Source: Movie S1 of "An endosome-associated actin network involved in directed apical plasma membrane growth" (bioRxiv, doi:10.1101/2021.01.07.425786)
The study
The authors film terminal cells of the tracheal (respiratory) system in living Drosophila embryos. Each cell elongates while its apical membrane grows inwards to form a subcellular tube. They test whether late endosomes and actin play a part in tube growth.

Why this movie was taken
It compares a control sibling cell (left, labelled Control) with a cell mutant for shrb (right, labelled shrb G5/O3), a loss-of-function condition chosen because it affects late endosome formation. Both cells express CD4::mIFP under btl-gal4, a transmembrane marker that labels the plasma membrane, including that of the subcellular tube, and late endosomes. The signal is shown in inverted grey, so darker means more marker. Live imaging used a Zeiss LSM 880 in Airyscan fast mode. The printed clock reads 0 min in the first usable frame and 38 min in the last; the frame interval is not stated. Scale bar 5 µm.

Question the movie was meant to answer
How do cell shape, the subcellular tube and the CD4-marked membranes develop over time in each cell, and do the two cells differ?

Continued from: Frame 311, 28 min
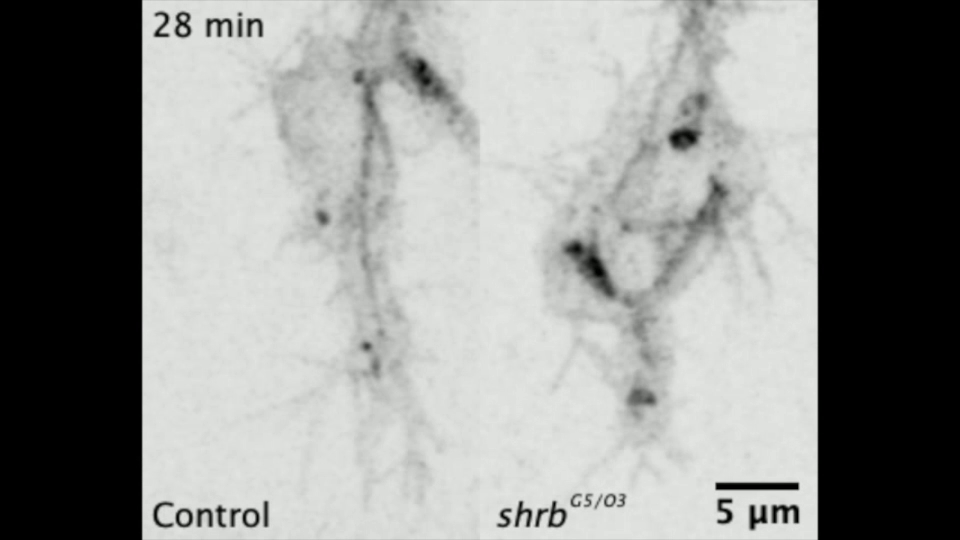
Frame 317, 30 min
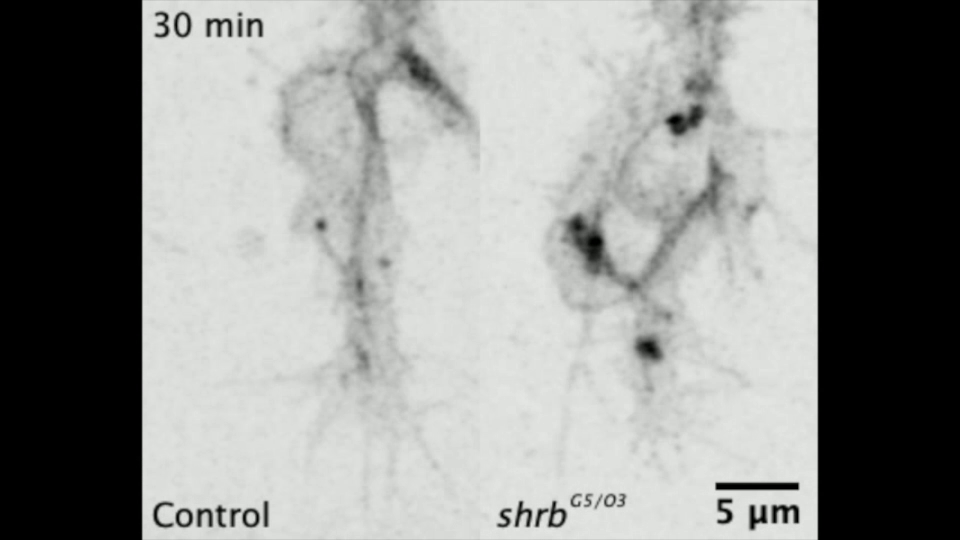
The control cell holds its tube while rearranging the membranes around it. The CD4-marked line still reaches roughly as far forward, but its front third is now beaded, and the two puncta near its end are no longer distinct, so they probably moved along the tube or joined it. The detached punctum now connects to the tube by a fine oblique strand about 3 µm long, perhaps a membrane tubule or a cytoskeletal track.

In the shrb cell, the tip patch moves about 3 µm rearward, closing much of its distance to the V's apex, which shifts back less than 1 µm. It becomes compact and dense, which favours a mobile endosome over a tube end, while the strand behind it fades: tube entry into the stalk is less secure than I suggested. The pale-centred body resolves into two lobes, so it may have been clustered compartments. Below it, a smooth membrane curve makes a nucleus or vacuole more likely. A side filopodium now reaches about 10 µm, so protrusion continues.

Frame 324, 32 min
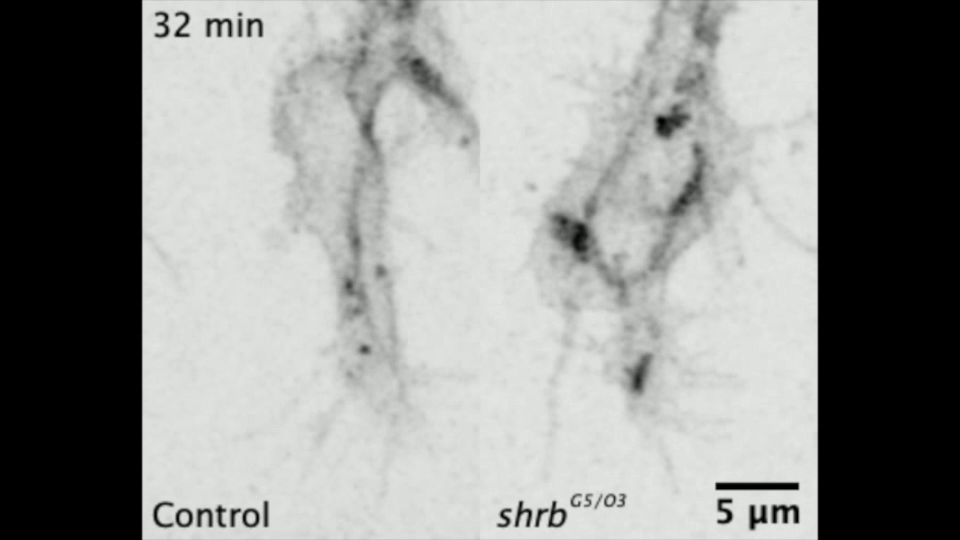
The shrb cell moves its tip compartment forward again by about 1.5 µm and stretches it along the stalk axis. Having slid back by 30 min and now reversed, it behaves like a mobile endosome pulled along a track rather than a tube end. The V's apex blunts into a U and sends only a short stub into the stalk, so no continuous tube follows. CD4 concentrates in a dense rod along the limb opposite the large clump, while a nearly straight line about 8 µm long now meets that clump; it may be the cell's lateral membrane. The curve that marked the pale oval at 30 min is faint rather than lost, so focus may explain its weakening, and a nucleus or vacuole remains likely. The column at the cell's rear is about 5 µm wide.

The control cell keeps its axial tube, but the front part is now faint. The side punctum and its strand have gone, while puncta persist along the tube with a compact one near the leading end, fitting continued endosome traffic. Its filopodia are sparser.

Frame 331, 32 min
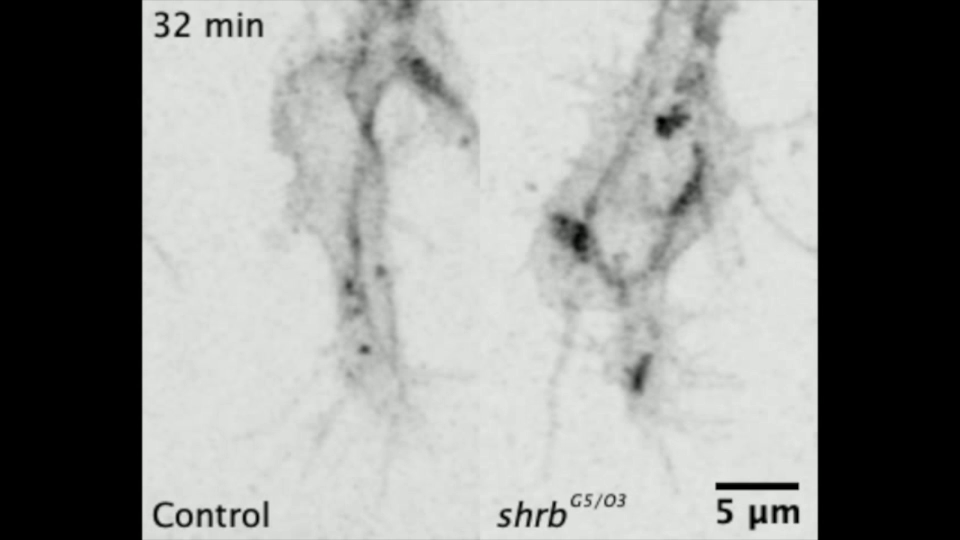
Neither cell changes, because the movie holds on the 32 min time point and no biological time passes. The stillness is no evidence of a pause in tube growth, endosome movement or filopodial activity.

The held image does show how differently the two cells package CD4 membrane at this stage. The control has only small puncta in its leading region, each under about 1 µm across, scattered beside or ahead of the tube. The shrb cell keeps much of its CD4 in a few dense bodies 2 to 3 µm long, including the large clump, the separate clump and the tip compartment. Enlarged endosomes that retain cargo, probably because ESCRT-III cannot sort it inward, would explain this, though folded apical membrane could contribute.

In the control, a second line flanks the tube about 2 µm away and continues toward the filopodia, so it is more likely the cell edge than the other wall of a lumen.

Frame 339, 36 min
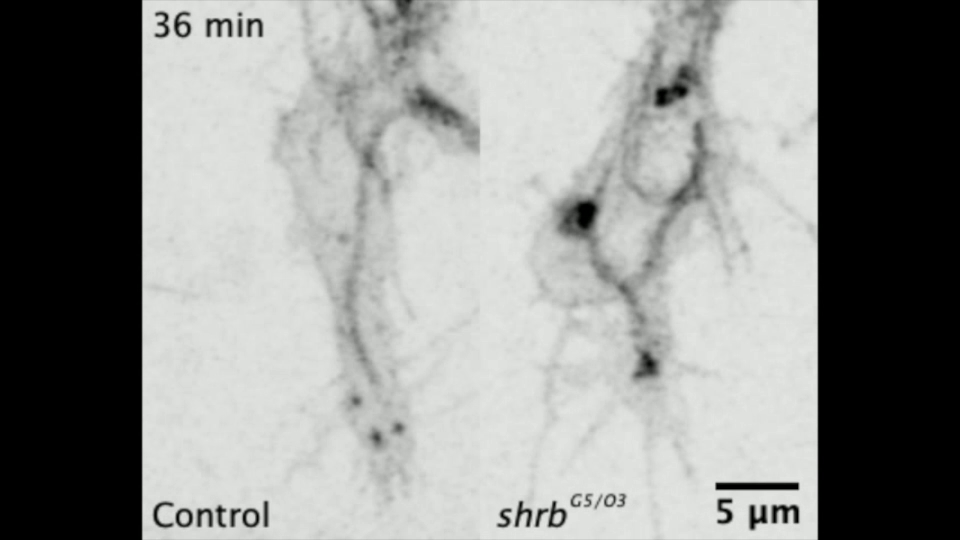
The control cell advances its leading region by about 3 µm, and its tube goes with it. By 36 min the CD4-marked line is again a smooth curve, ending about 4 µm farther forward than its clearest part at 32 min. Its bend has moved forward by about 2 µm, so the tube measures about 14 µm from there, as it did at 28 min: much of this advance is the whole tube moving with the cell or returning to focus. Two puncta flank its front at 34 min; by 36 min three lie roughly 1.5 to 3.5 µm beyond its end. These are probably late endosomes moving with, or ahead of, the growth front.

In the shrb cell, the V becomes a Y. The tip compartment slides back about 2 µm by 34 min, then moves forward as a thick, continuous stem about 4 µm long links it to the apex. CD4 membrane therefore does follow into the stalk, which I doubted at 32 min, but the stem could be a side branch of the tube or an endosomal link pulling on its bend. The large clump compacts beside one limb. The oval outline is sharp again, so a nucleus or vacuole is likely.

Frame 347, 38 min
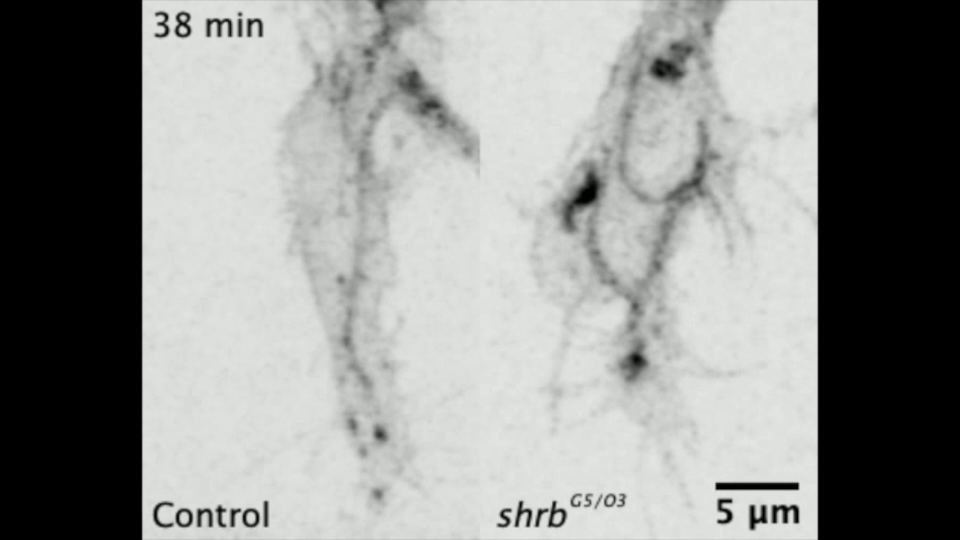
The shrb cell separates its large clump slightly from its presumptive tube. At 36 min the clump sat on one limb of the Y. By 38 min it has stretched into a comma shape and shifted rearward by over 1 µm, while the limb stays smooth as far as the clump and fades to a faint line beyond it. This favours a swollen endosome lying against the tube over folded apical membrane, and suggests the tube may end there. The stem still joins the tip compartment but is straighter and slightly shorter, because the fork moved forward while the tip stayed put. The oval outline sharpens, supporting a nucleus or vacuole between the membranes.

The control cell keeps one axial tube, now fainter and kinked near its front, whose tip has barely advanced. Small puncta remain around its end, and one lies over 3 µm ahead of the others, probably an endosome moving forward.

Over 38 min both cells make filopodia and become longer, but differently. The control's front advances about 7 µm. The shrb cell's front gains about 3 µm by 8 min and no more, and its later lengthening is toward the rear. It also differs by its bent or forked tube and large CD4 bodies, though one cell pair cannot show how general this is.

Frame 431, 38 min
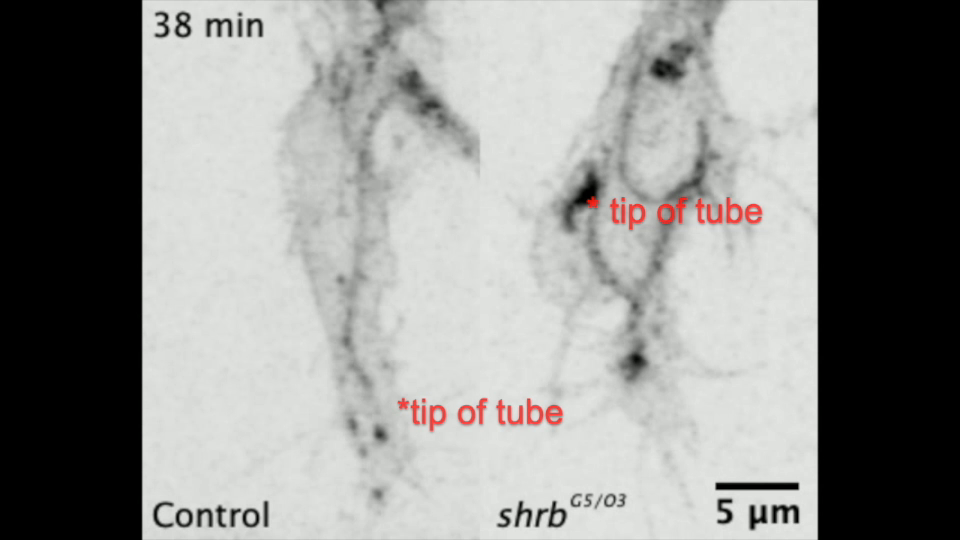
Neither cell changes, because the movie holds at 38 min, but the authors now label the tube tip in each cell, and this revises my reading of the mutant. They place the shrb tube's tip beside the large clump, about 10 µm behind the tip compartment, so a forked tube whose leading end runs through the stem is probably wrong. The limb that ends at the clump is then the tube's front part, having turned back from the outgrowth, and the stem may be a side link or other CD4-marked membrane. The asterisks at 16 min probably also marked tube tips, which in the mutant means its tip already lay beside this clump.

On this reading, the control tube ends just behind small puncta near the leading filopodia, while the mutant tube's tip lies well short of its cell's front, beside a large CD4 body. Tube direction thus appears uncoupled from protrusion in the shrb cell, perhaps because swollen endosomes cannot support membrane delivery or actin organisation at the correct end, although nothing here shows actin or proves that cause.

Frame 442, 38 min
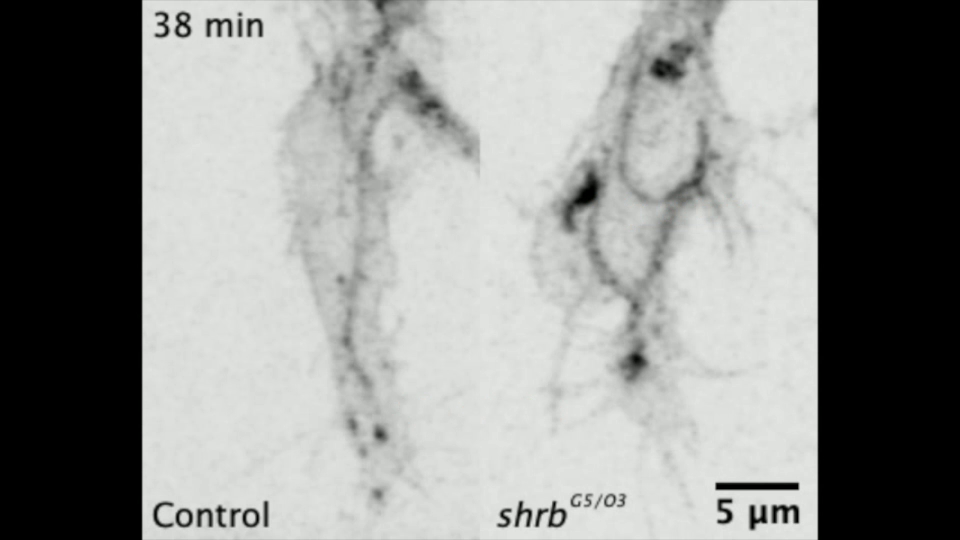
Neither cell changes, because the movie holds at 38 min while the tip labels fade, so this stillness says nothing about growth.

With the label gone, the shrb cell shows both limbs of its CD4-marked V without a break between them. One tube may run about 8 µm forward along one limb, turn back at the apex and follow the other for about 7 µm, ending beside the large CD4 body where the authors put its tip. This would also explain why the strand bowed into a V around 20 min: the tube's middle probably moved toward the outgrowth while its tip stayed near that body.

The shrb cell may therefore still make tube membrane, roughly as much as the control's axial tube, but fail to direct its tip toward the filopodia. Abnormal late endosomes might fail to organise the actin guiding it, but actin is not labelled here and CD4 cannot prove the path.

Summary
A tracheal terminal cell extends filopodia and elongates at its basal side while its apical membrane grows inward from the stalk junction as a subcellular tube. Late endosomes may sort membrane for the tube or organise actin around it. CD4 marks all these membranes, so I identified compartments by shape, movement and the authors' tip labels.

At 0 min neither cell has a long tube. The control forms a CD4-marked strand by 10 min and turns it toward the filopodia by 12 min. From its bend the presumptive tube is about 9 to 10 µm long at 20 min and 14 µm at 28 min. It is still about 14 µm at 36 min, when it lies farther forward with the cell. A compact body sits near its front from 16 to 24 min, then smaller puncta do. A rod on the far side of the dense mass is probably the stalk's own tube.

The shrb cell sends out filopodia and a protrusion, whose front gains about 3 µm by 8 min and then stays put. It later lengthens toward the rear. Its strand becomes a V at 20 min, probably one tube bent back on itself, and the authors' label at 38 min puts the tip beside a large CD4 body about 10 µm behind the tip compartment.

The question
The movie answers this partly. Both cells make filopodia, but the control's front advances about 7 µm over 38 min and the shrb cell's about half that. This fits poor basal growth reported in other shrb cells (PMC7429744), though sample drift makes the comparison rough. The control grows one axial tube toward its leading filopodia, with small puncta around its front (16, 24, 32 and 38 min). The shrb cell keeps CD4 in large bodies 2 to 3 µm long, and its tube appears misdirected rather than absent (24 to 38 min, with the tip label at 38 min). Swollen late endosomes fit ESCRT-III loss, but CD4 alone cannot identify them or fully trace the tube. With one cell per genotype and no actin marker, neither generality nor mechanism is established.

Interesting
1. The shrb tube's side, rather than its tip, seems drawn into the outgrowth. The V's apex points into the stalk at 24 min and joins the tip compartment by a stem at 36 to 38 min. A pulling link may attach to the wrong part of the tube. Confidence is low to moderate. Image apical and actin markers, then cut the stem with a laser and look for recoil.

2. The shrb tip compartment shuttles, back about 3 µm by 30 min, forward by 32, back by 34 and forward by 36, while the V's apex moves far less. It may be an endosome pulled in both directions by motors. I am fairly sure it moves, less sure why. Image it with Rab7 and microtubules every few seconds, and perturb dynein or kinesin.

3. Control CD4 bodies often lie ahead of the tube, at 24 min and at 36 to 38 min. In other control cells such vesicles carry apical polarity proteins and probably arise from the apical membrane (PMC7429744). They might mark the tube's path or merely share its tracks. The position is clear, the role here a guess. Ablate or displace them and measure the tube's course.

